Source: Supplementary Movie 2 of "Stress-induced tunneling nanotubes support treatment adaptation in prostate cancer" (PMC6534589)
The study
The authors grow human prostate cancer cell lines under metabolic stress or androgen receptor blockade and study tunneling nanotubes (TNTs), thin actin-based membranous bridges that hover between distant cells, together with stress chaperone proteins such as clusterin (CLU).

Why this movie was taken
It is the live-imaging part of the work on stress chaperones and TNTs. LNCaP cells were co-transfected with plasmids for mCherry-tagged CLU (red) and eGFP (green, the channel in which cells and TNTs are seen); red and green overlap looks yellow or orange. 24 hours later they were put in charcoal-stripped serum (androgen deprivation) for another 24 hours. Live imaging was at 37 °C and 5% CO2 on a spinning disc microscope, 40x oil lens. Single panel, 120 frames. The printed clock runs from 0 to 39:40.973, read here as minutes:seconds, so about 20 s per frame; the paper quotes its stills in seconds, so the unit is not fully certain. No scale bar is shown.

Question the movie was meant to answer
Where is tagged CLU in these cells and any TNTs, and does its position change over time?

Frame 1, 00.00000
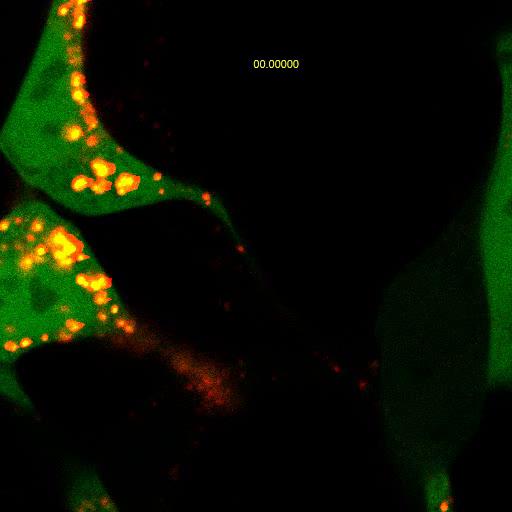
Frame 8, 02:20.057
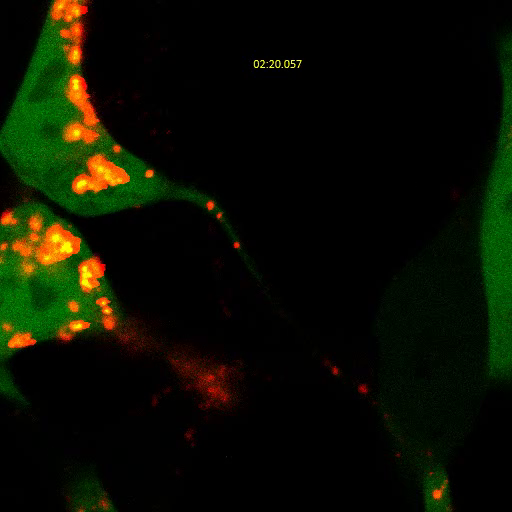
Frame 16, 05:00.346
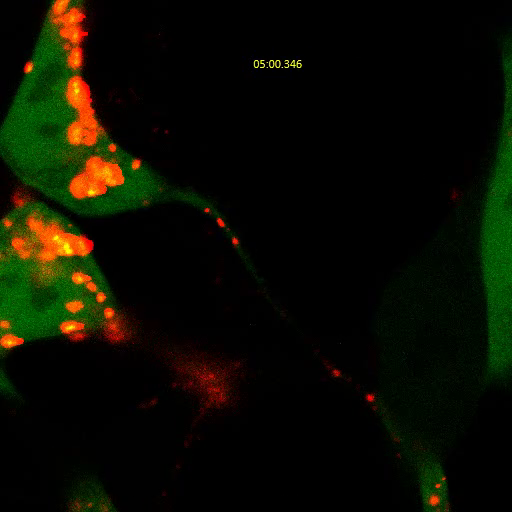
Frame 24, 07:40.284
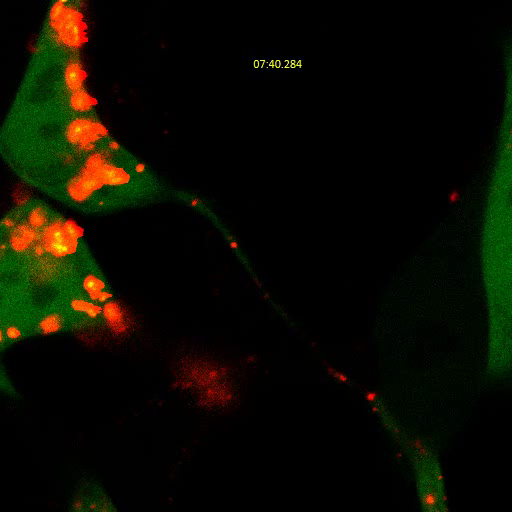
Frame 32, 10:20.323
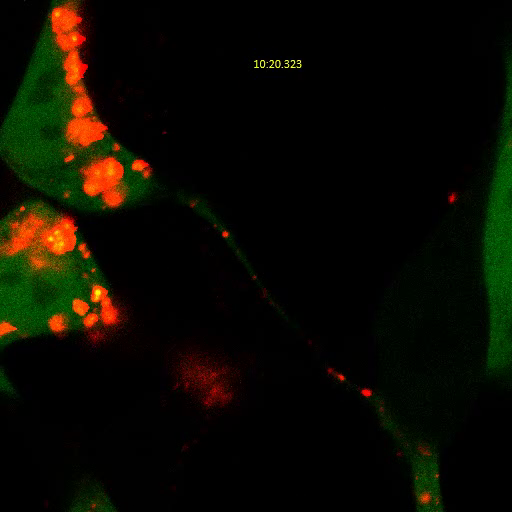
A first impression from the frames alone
The bridge may be two processes meeting: eGFP from the far process advances toward the upper cell while CLU steps the other way. Seen: at 0:00 the far process's clear eGFP ends well short of the distal puncta. By about 23:20 a brighter eGFP neck reaches the leading CLU punctum, and by 38:21-39:40 it extends a little past it. Meanwhile eGFP at the upper cell's end is lost. The leading punctum sits near the eGFP step for many minutes, then steps deeper into the far process at about 31:00 and just after 37:21. Known: bridges can form from two protrusions, and their junction may be closed or open. Inference: the eGFP step could be the border between two cells' cytoplasm, with the punctum held at it and then engulfed or passed across. If so, the 37:21 hop is the best candidate moment for transfer. A tilting focal plane could also create the eGFP step, so confidence is low to moderate.

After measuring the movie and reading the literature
Apparent green advance is probably shifting focus
In one bridge between two cancer cells, the green border that seems to creep along is probably the plane of focus sliding along a tilted bridge, although one tagged clusterin particle really does step a short way into the wider neck of the far cell.

The reader asked whether this bridge between two LNCaP cells is two processes meeting, with the far cell's green advancing while a clusterin (CLU) particle is held at the border and then passed on. There is one movie, one bridge and one leading particle, no depth information, and both cells carry the same labels, so a cell border cannot be tested here.

What is seen: a bright green step moves about 100 px toward the upper cell over 100 frames, and green leaves the upper stalk far beyond the loss in its cell body. But a dim neck already reaches the CLU particle by frames 10-20, and the end of that neck shifts only about 10 px in the whole movie. The neck brightens in place.

A focal section sliding along a tilted bridge is my best account, at about 70%. At 11 separate positions the time of greatest brightness runs in order along the bridge (rank correlation 0.84, or 0.95-0.97 with three bleach references), and 8 of 11 rise then fall in the raw data. Red objects on the left fade (14 of 17, several being one patch) while on the right only 1 of 13 fades and 8 rise. Free eGFP would even out within seconds, so slow flow is unlikely.

Against it: the tube does not broaden as it dims, as simple defocus would predict, and the neck widens from about 9 to 13.5 px as it brightens, which true thickening would also give. Cell bodies lost green unevenly, so bleach correction is insecure. Thickening of the neck, alone or together with focus, stays open at about 20%.

Two real features remain. A thin tube joins a blunt, wider neck, with green on both sides; narrower calibre could explain the drop. And the particle truly moves into the neck: its distance inside the shoulder grows from 4 to 15 to 23 px. The final step is one of five above 4 px, three of which came by frame 36, so it is not a unique transfer moment.

The paper shows this field in Fig. 4C and reports two-way CLU movement; its stills show the fading stalk and brightening neck without comment. Nearest in print is cryo-EM showing that TNTs can contain tubes from both directions and end open or closed. Movie 1 is transmitted light and cannot test any of this.

Verdict: probably focus, not proven; the particle's step is real, its crossing between cells untested.

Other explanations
1. Far-process neck really thickens or fills with cytoplasm while the upper stalk thins: for, neck widening and straightening; against, neck end shifts only about 10 px and red objects off the bridge change in the same left-right sense. About 20%, and it may act together with focus.
2. Two cells' processes meeting at a closed junction, particle held there then passed (reader's reading): for, a persistent blunt neck end with the thin tube joining at one side (f96-120) and the particle near it most of the movie; against, green on both sides, steps not unique, no membrane marker, and both cells carry the same two labels. Needed test (two colours, photobleaching) cannot be run. About 10%.
3. Bleaching alone: rejected for the neck, which brightens in absolute terms (arc 420: 19 to 46) while cell bodies dim.
4. Overlap with the dim cell: its own green lies over or under the neck and fades, likely contributor to the contrast change.
5. The step itself may be calibre: neck FWHM 10-14 px against 6-8 px for the tube next to it; inferred, not tested.
The detrended co-movement of neck front and particle (r 0.68 at half level, 0.42 at 0.7) would favour a particle tethered at the neck end, but red signal leaking into green could give it.

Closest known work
PMC6341166 (opened), nearest: cryo-EM shows that one light-microscopy TNT can be a bundle of thinner tubes with tips from opposite directions, and that ends can be open or closed, including one inserted into the facing cell. Same idea as the reader's; it shows membranes in fixed neuronal cells, this movie shows none. What is left as new here is only an unproven live case.
PMC6534589 (opened): same movie, two-way CLU traffic, no step. 
PMC13105407 (opened): review of open and closed TNTs and possible barriers to diffusion. 
PMC11762852 (opened): two-way organelle traffic in prostate cancer TNTs. 
PMC5709493 (abstract only): gap junctions at TNT ends.

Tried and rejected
First path and particle track sat about 30 px off; redone in a check. No duplicated or spliced frames: frame differences 1.5-3.0 throughout. Edge-width fits on cell outlines were unstable and not used. Tube-width test for defocus gave no broadening, reported as against or neutral. A misplaced red box was replaced in a check. The red census first included three hits on the printed clock (y=64), removed by hand. The Spearman p values in checks are not quoted because neighbouring points are not independent.

